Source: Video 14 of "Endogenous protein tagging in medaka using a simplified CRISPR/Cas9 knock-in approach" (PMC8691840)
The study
The authors use CRISPR/Cas9 with PCR-amplified donors to insert fluorescent proteins into endogenous genes of medaka fish (Oryzias latipes), and characterise the resulting knock-in lines by live imaging.

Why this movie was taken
It follows one tracked skin epithelial cell nucleus in the mid-trunk of an anaesthetised stage 39–40 mScarlet-pcna embryo, imaged by confocal microscopy. Pcna is a DNA replication protein; mScarlet reports its endogenous level and distribution. These are plots made from the time-lapse, not the raw images. Left: 3D surface plot of the nuclear region; x and y in microns, height (0–160) presumably pixel intensity, colour changing with height. Middle: mScarlet-Pcna intensity in the nucleus, divided by its starting value, against time in minutes, drawn as the movie runs. Right: histogram of pixel intensities (horizontal axis 0–250, vertical 0–400). Printed clock is hours:minutes, 00:00 to 20:30; the interval is not stated, probably about 10 min.

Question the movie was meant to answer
How do the level and the pixel intensity distribution of mScarlet-Pcna in a single nucleus change over time, and can they be used to read cell cycle phase?

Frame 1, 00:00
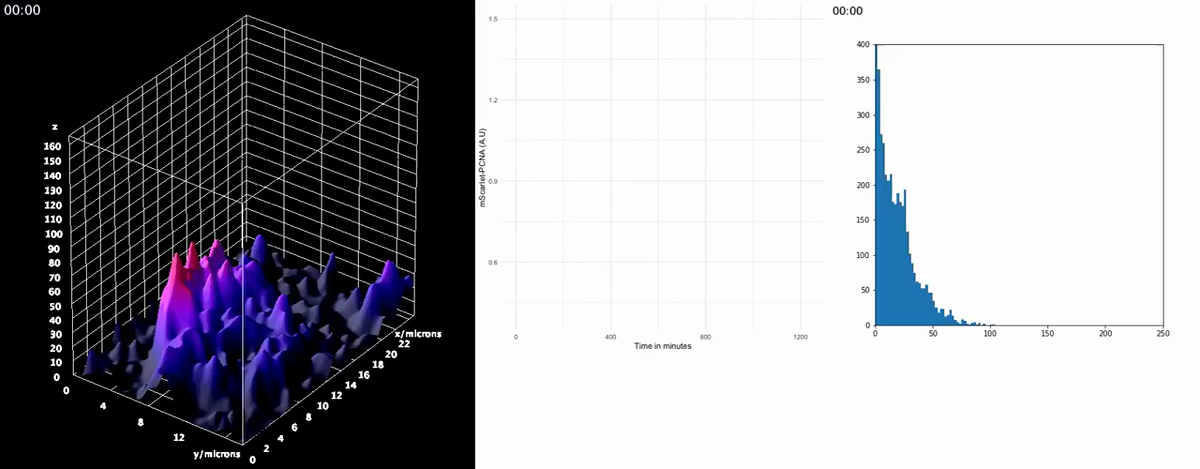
This skin epithelial cell in the trunk of a medaka embryo carries mScarlet fused to its own Pcna, so the signal follows the endogenous protein under its native regulation. Pcna forms a ring-shaped clamp that encircles DNA and tethers polymerases during replication. In other cycling cells it is fairly evenly spread through the nucleus in G1, gathers into replication foci in S phase, often largest and brightest late in S, and disperses again in G2. When the nuclear envelope breaks down at mitosis, it spreads through the cell. Total level should therefore report synthesis, degradation and dilution, while the pixel distribution should report how much Pcna is clustered at replication sites. The experiment asks whether the two together reveal cell cycle phase.

At the start the nucleus holds modest Pcna. Most pixels in the region are dim, with a shoulder near 20–25 that probably represents nucleoplasmic Pcna above background, and only a sparse tail approaches 100. The signal is uneven, with several ridges and peaks concentrated on one side, but at this low level noise could make similar spikes. No strongly bright foci stand out, so G1 is plausible, though one time point cannot exclude early S or G2; the level trace has not yet begun.

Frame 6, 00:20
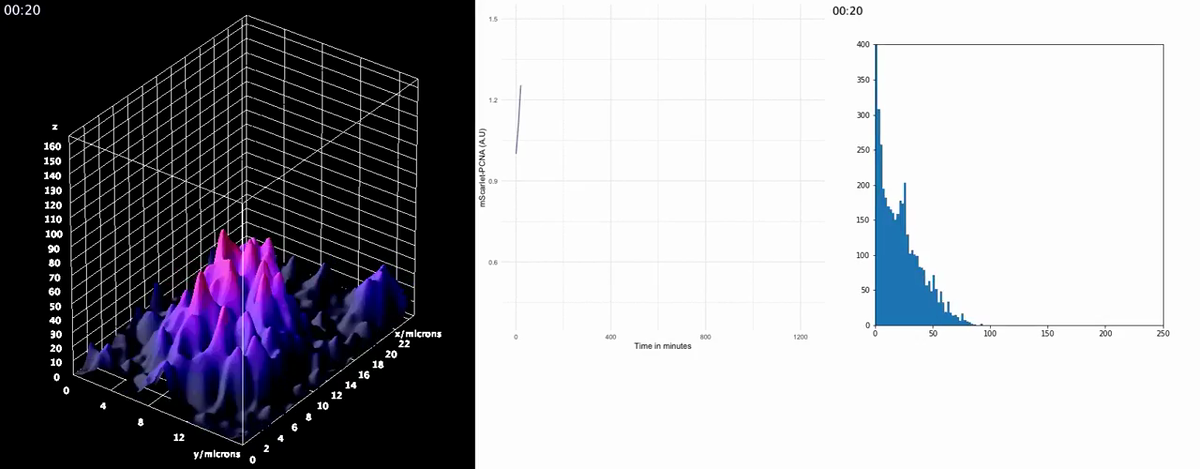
The nucleus appears to be gaining Pcna without packing it into strong replication foci. The normalised level climbs from 1.0 to about 1.25 in 20 minutes, and more pixels fall between roughly 30 and 60, while the brightest still stop near 90–100. Rather than a few sites brightening, the signal has spread from the one-sided ridge into a broader mound across the nucleus. The peaks change height and place within ten minutes, so the early ridge probably was not a set of stable foci.

In other cycling cells, E2F-driven transcription raises Pcna as they move through G1 toward S phase, so this cell may be building its replication machinery. A 25% gain in 20 minutes is fast for new synthesis alone, however; import from the cytoplasm could contribute, and the nucleus shifting in the focal plane could give a similar rise. G1 or early S both remain possible; a sustained climb would favour real accumulation.

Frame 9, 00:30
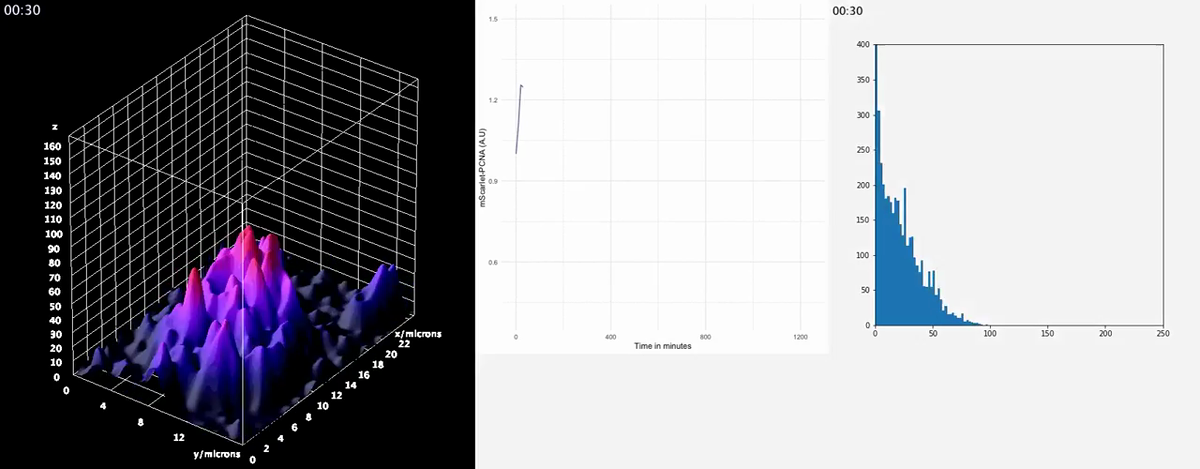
The nucleus has stopped gaining Pcna for the moment: the level holds at about 1.25 of its starting value, with a slight dip at the end. The pixel distribution also barely changes, and the brightest pixels still end near 90–100, so Pcna has not moved from the nucleoplasm into strong replication foci. The peaks have rearranged again over the same broad mound. Replication foci in other cells typically last longer than ten minutes, although they can move, so much of this texture is probably noise or small shifts of the nucleus through the optical section.

A quick rise followed by a pause weakens the idea of steady E2F-driven accumulation and makes a focal shift or a brief burst of import more likely, though one interval cannot rule out slower synthesis. The cell still fits G1 or early S, with no sign of late-S clustering or mitotic dispersal.

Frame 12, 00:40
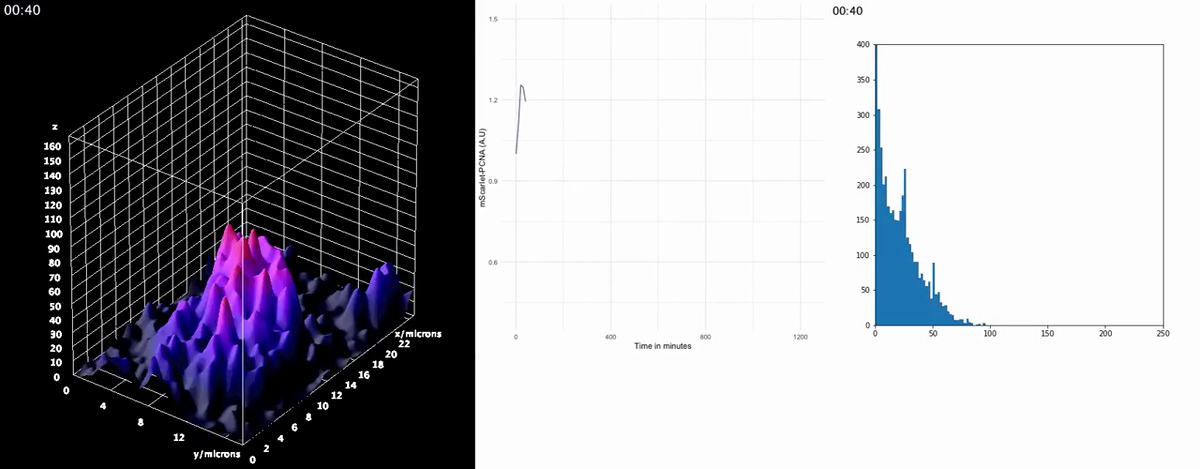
The nucleus has given back a little of its apparent Pcna gain, with the level easing from about 1.25 to 1.2 of its starting value. Pcna is a long-lived protein in other cycling cells, so rapid degradation is an unlikely cause. A rise and partial fall within 40 minutes fits a small movement of the nucleus through the optical section, or measurement noise, better than a cell cycle step, although some exchange with the cytoplasm remains possible.

Pcna still shows no sign of gathering into strong replication foci: the brightest pixels remain near 90–100, and the peaks have again rearranged, now on a more continuous central mound. The sharper histogram spikes near 25 and 50 are evenly spaced, which suggests detector steps, so my earlier reading of the 20–25 shoulder as a distinct nucleoplasmic pool was too confident. G1 or early S both remain open, and the nucleus shows no mitotic dispersal.

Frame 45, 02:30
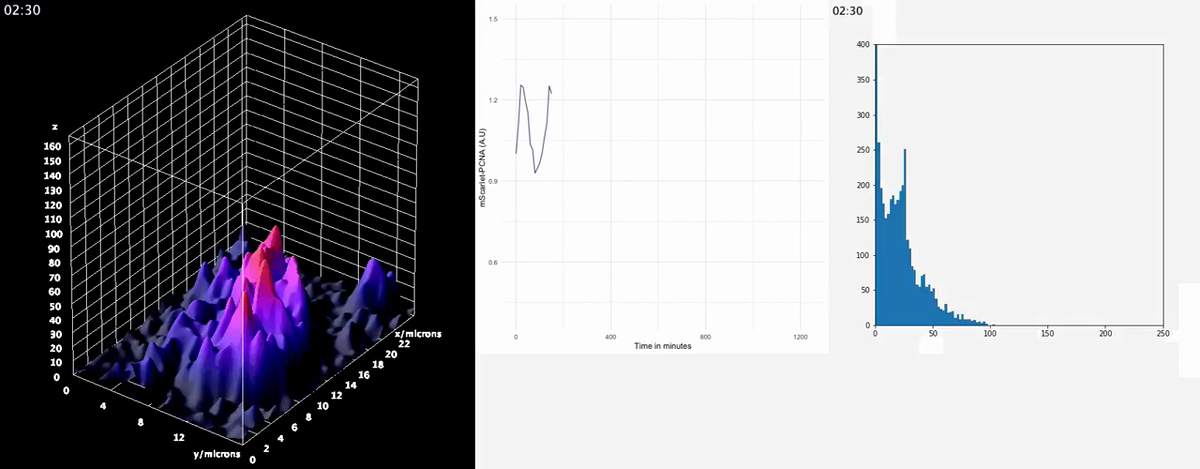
The nucleus has lost and regained its apparent Pcna without a net change: the level falls to about 0.93 of its starting value near 80 to 90 minutes, then climbs back to about 1.25 by 140 minutes and slips slightly. A smooth swing of this size, lasting about two hours, is more than frame-to-frame noise. It is hard to explain by degradation and resynthesis of a stable protein, so the nucleus probably drifted partly out of the optical section and back as the skin shifted. Reversible exchange with the cytoplasm remains possible.

Pcna is distributed differently on its return. At the low point the nucleus was a flat, dim mound with almost no pixels above 70; now a ridge along one flank carries a sparse tail to about 100. This could be early clustering at replication sites, but similar one-sided ridges have already come and gone, so it needs to persist. G1 or early S remains the best fit, and the full recovery argues against mitotic dispersal at the dip.

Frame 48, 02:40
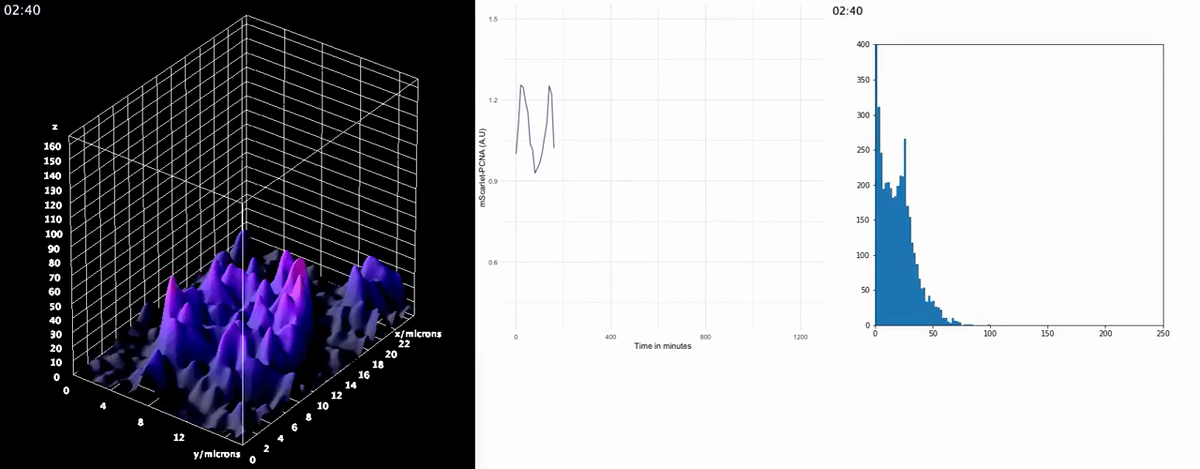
The nucleus abruptly loses the Pcna signal it had just regained: the level drops from about 1.22 to 1.02 of its starting value in ten minutes, roughly a sixth. That is too fast for turnover of a normally stable protein, and it makes a second rise and fall of similar size, so drift through the optical section remains the likeliest cause, with exchange with the cytoplasm less likely.

The ridge along one flank, which I had held open as possible early clustering, has collapsed. The brightest pixels now end near 80 instead of 100, and more pixels fall below about 35. Pcna now forms scattered, lower peaks around a shallower centre. Peripheral replication sites or exclusion by a nucleolus could produce that pattern, but one noisy time point cannot show either. Pcna still fills a broad nuclear region, which argues against mitotic dispersal. G1 or early S remains the best fit, and level alone is proving a poor guide to phase over such short intervals.

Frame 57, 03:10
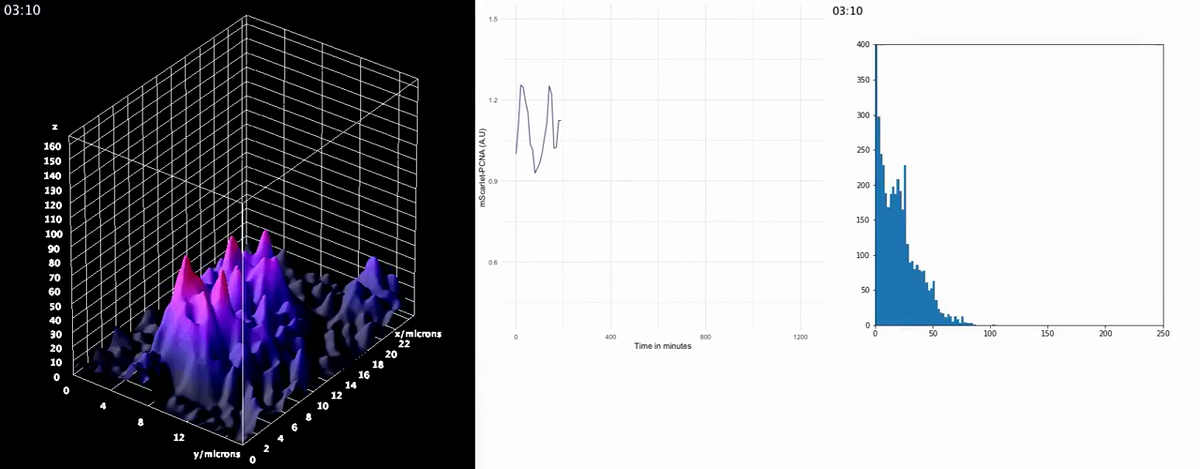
The nucleus has recovered about half of its last apparent Pcna loss, and what it holds is now concentrated toward one flank. The level stays near 1.02 for ten minutes, steps to about 1.12 by 03:00 and then holds. The ring of peaks around a shallow centre lasts through 02:50, so it was more than one noisy time point, but it is gone by 03:00, too brief to support stable peripheral replication sites.

Pcna is also less evenly spread: fewer pixels sit near 25–30 and a shoulder has formed at about 35–50, although the brightest pixels still mostly end near 85–100. A brighter subset without a large rise in total could mean early clustering at replication sites. However, the flank stays bright at 03:00 and 03:10 while its individual peaks rearrange, so a tilt or shift of the nucleus through the optical section explains it equally well. G1 or early S remains open; foci that persist and brighten would favour S.

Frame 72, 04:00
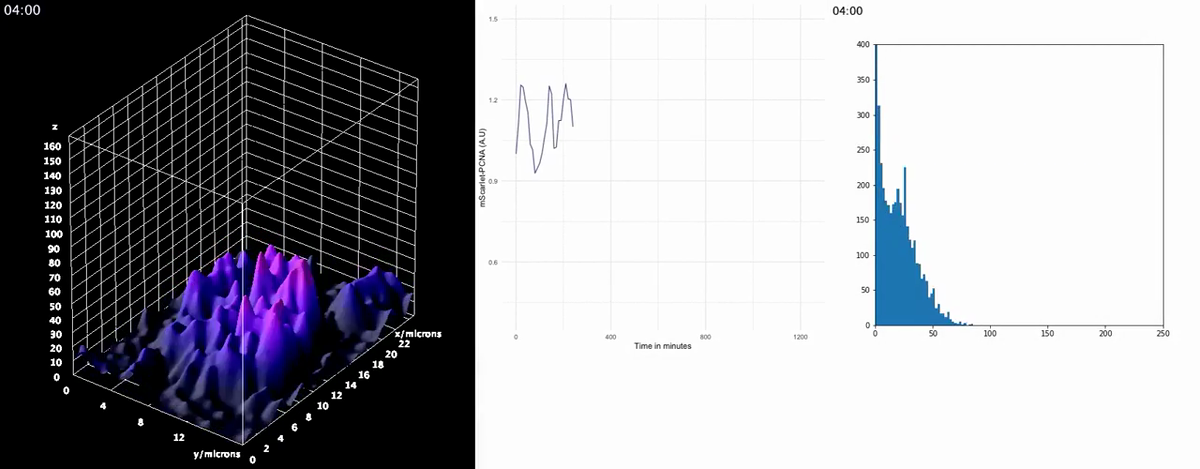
The nucleus rises to about 1.26 of its starting Pcna level by 03:30, then slips back to about 1.10 by 04:00, ending close to where it began this interval. This is the third peak at nearly the same ceiling, after those near 20–30 and 140 minutes. A roughly constant pool of Pcna, sampled more or less fully as the nucleus moves through the optical section, would give a repeated ceiling with no net gain. Steady accumulation toward S phase would not, although repeated exchange with the cytoplasm remains possible.

The flank concentration I had kept open as early clustering does not last: Pcna spreads into a broad mound by 03:30, is briefly highest on another side at 03:50, and is low and scattered by 04:00. The brightest pixels never pass about 90, and at 04:00 most end near 70–80. With no lasting foci even at the peak level, most Pcna is probably still nucleoplasmic. That does not choose between G1 and early S: the first S phase foci are small and diffuse in other cells (PMC3447815) and could be lost in this noise, and the authors' own recording of this same nucleus labels it S phase here.

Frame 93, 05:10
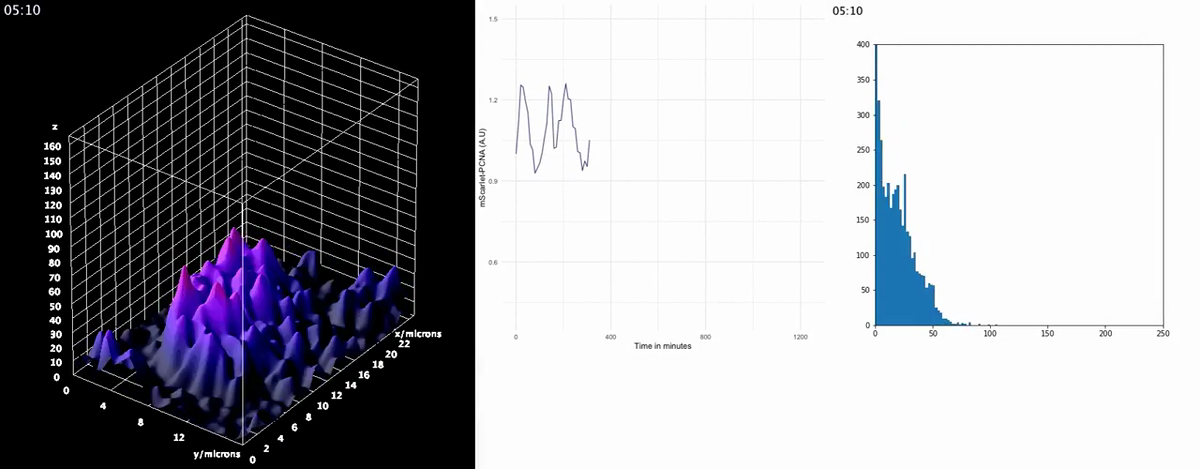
The nucleus sinks back to its earlier low, then starts to recover: Pcna falls from about 1.10 to 0.94 of its starting value by 04:40, hovers there, and reaches about 1.05 at 05:10. This nearly matches the first trough, so the level has both a repeated ceiling and a repeated floor. That fits a fairly constant pool sampled differently as the nucleus moves, with no net synthesis or loss.

At the low point Pcna is most evenly spread, with a hump at about 15–30 and few pixels above 60. The hump is broader than single detector steps, so I dismissed the earlier shoulder too completely; part of it is probably nucleoplasmic Pcna.

The brighter side then switches to the opposite flank, where a few peaks carry a very sparse tail to about 105 by 05:10. A tilting nucleus explains this well: neighbouring nuclei do not brighten and dim in step with this one, so the cause lies in this cell rather than in the focus of the whole field. Early clustering is possible if the peaks persist. G1 and early S both remain open, because small early foci would not show here.

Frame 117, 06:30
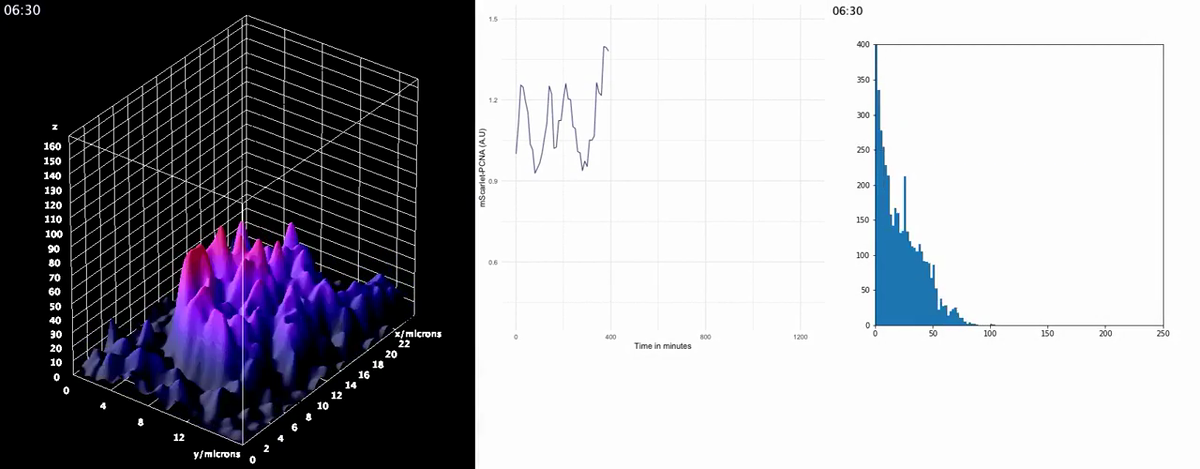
The nucleus breaks through its earlier Pcna ceiling for the first time, which weakens my view of a constant pool merely sampled differently. The level holds near 1.05 until 05:30, returns to the old ceiling of about 1.26 by 05:40, then steps to about 1.40 at 06:10 and stays near 1.38 at 06:30. A step of almost 0.2 in ten minutes is too steep for synthesis alone, so movement through the optical section or import probably adds to it. Real accumulation ahead of or during early S phase is now more plausible, if the level stays high.

The gain is spread through much of the nucleus: pixels shift from about 15–25 into shoulders at 35–50 and 60–75, while the brightest still end near 85–105. One flank stays high throughout and carries a broad peak by 06:30, but its individual peaks keep rearranging, so this is not yet convincing clustering at replication sites. Late G1 or early S fits best.

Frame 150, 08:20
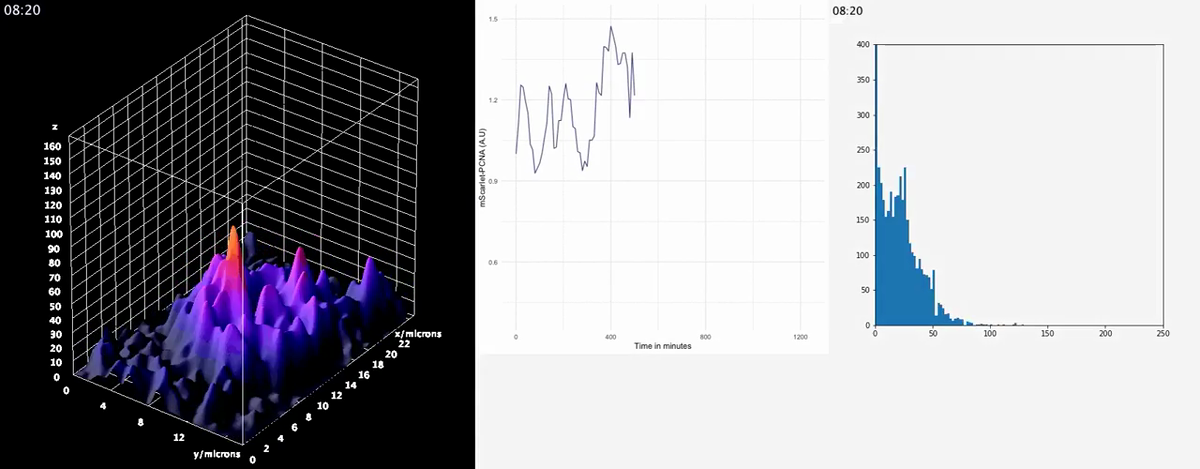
The nucleus holds more Pcna for about 100 minutes than at any earlier point, then becomes unstable. The level peaks near 1.47 of its starting value around 06:40, stays at about 1.33 or above until roughly 07:50, then swings to 1.13, 1.37 and 1.22 by 08:20. Swings this large within ten minutes cannot be turnover of a stable protein, so movement through the optical section probably dominates them. The long plateau still favours some real accumulation, and even the new low stays above the earlier floor near 0.93.

Through the plateau Pcna fills a broad, fairly even mound with few pixels above 90, fitting mainly nucleoplasmic protein. At 08:20 one narrow peak reaches about 120, with a very sparse tail to about 125, the brightest yet, although the total has fallen and most nuclear pixels sit near 15–30. Such local concentration without a total gain is the first good candidate for a replication focus, but it was absent at 08:00 and could be noise. Late G1 or early S still fits; persistence would favour S.

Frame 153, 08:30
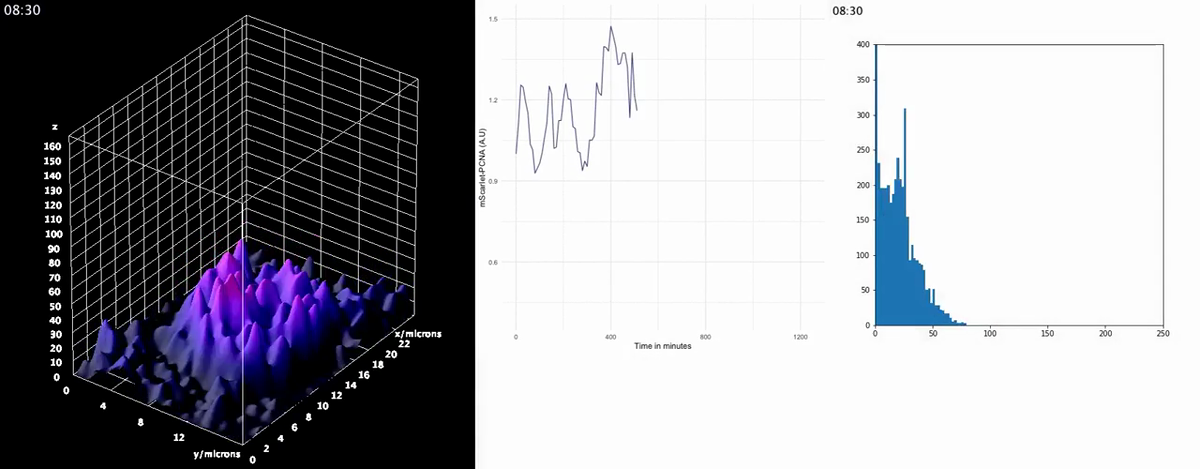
The nucleus has lost its only good candidate for a replication focus. The narrow peak near 120 is gone within ten minutes, the brightest pixels now end near 80, and Pcna lies in many peaks of similar, modest height across the nucleus. Replication foci in other cells usually outlast such an interval, so that peak was probably noise or a small structure that left the optical section, and my tentative case for S phase based on it falls away.

The level eases only from about 1.22 to 1.16 of its starting value, so a few extreme pixels vanished while the bulk pool stayed nearly the same. That shows why distribution and total must be read separately. More pixels now sit near 20–25, as expected for dispersed nucleoplasmic Pcna, though the single tall spike there is probably a detector step. The level has fallen back below the earlier ceiling of about 1.26, which weakens the case for lasting accumulation. A dispersed pattern at this noise level fits G1 or early S equally well, so losing the peak removes one piece of evidence without pointing to G1.

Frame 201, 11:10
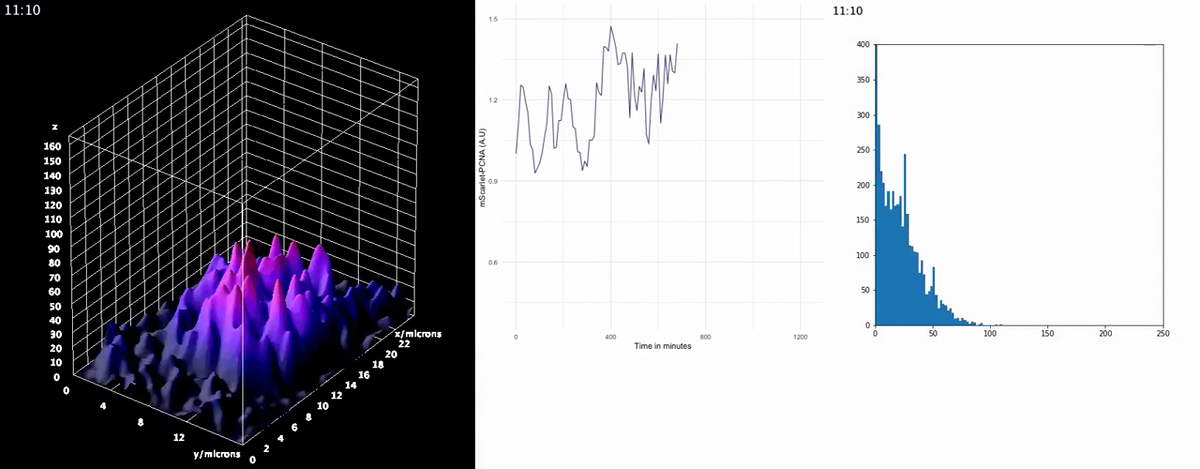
The nucleus again holds Pcna near the level of its earlier plateau, and its lows are rising. The level swings from about 1.31 to 1.04 of its starting value by 09:20, and between about 1.37 and 1.12 around 10:00–10:10. It then stays at about 1.2 or above and is about 1.30 at 11:10. The ten-minute reversals are too fast for synthesis and degradation, so they are probably movement through the optical section or noise. The climbing floor, however, suggests a larger pool, so I discounted lasting accumulation too soon at 08:30. Neighbouring nuclei have faded since the start, which makes a gain in this one harder to blame on illumination.

Pcna has still not gathered into strong foci. At the dips most nuclear pixels sit near 15–25; by 11:10 more lie at about 35–65, with only a very sparse tail to about 110. The same flank carries high peaks from 09:20 to 10:40, but they do not steadily brighten, and by 11:10 similar peaks are spread across the nucleus. In cultured human cells endogenous PCNA stays low after mitosis and climbs gradually from about the start of S phase (PMC5464964), so the larger pool leans toward S, with small foci lost in the noise; G2 cannot be excluded from this dispersed pattern.

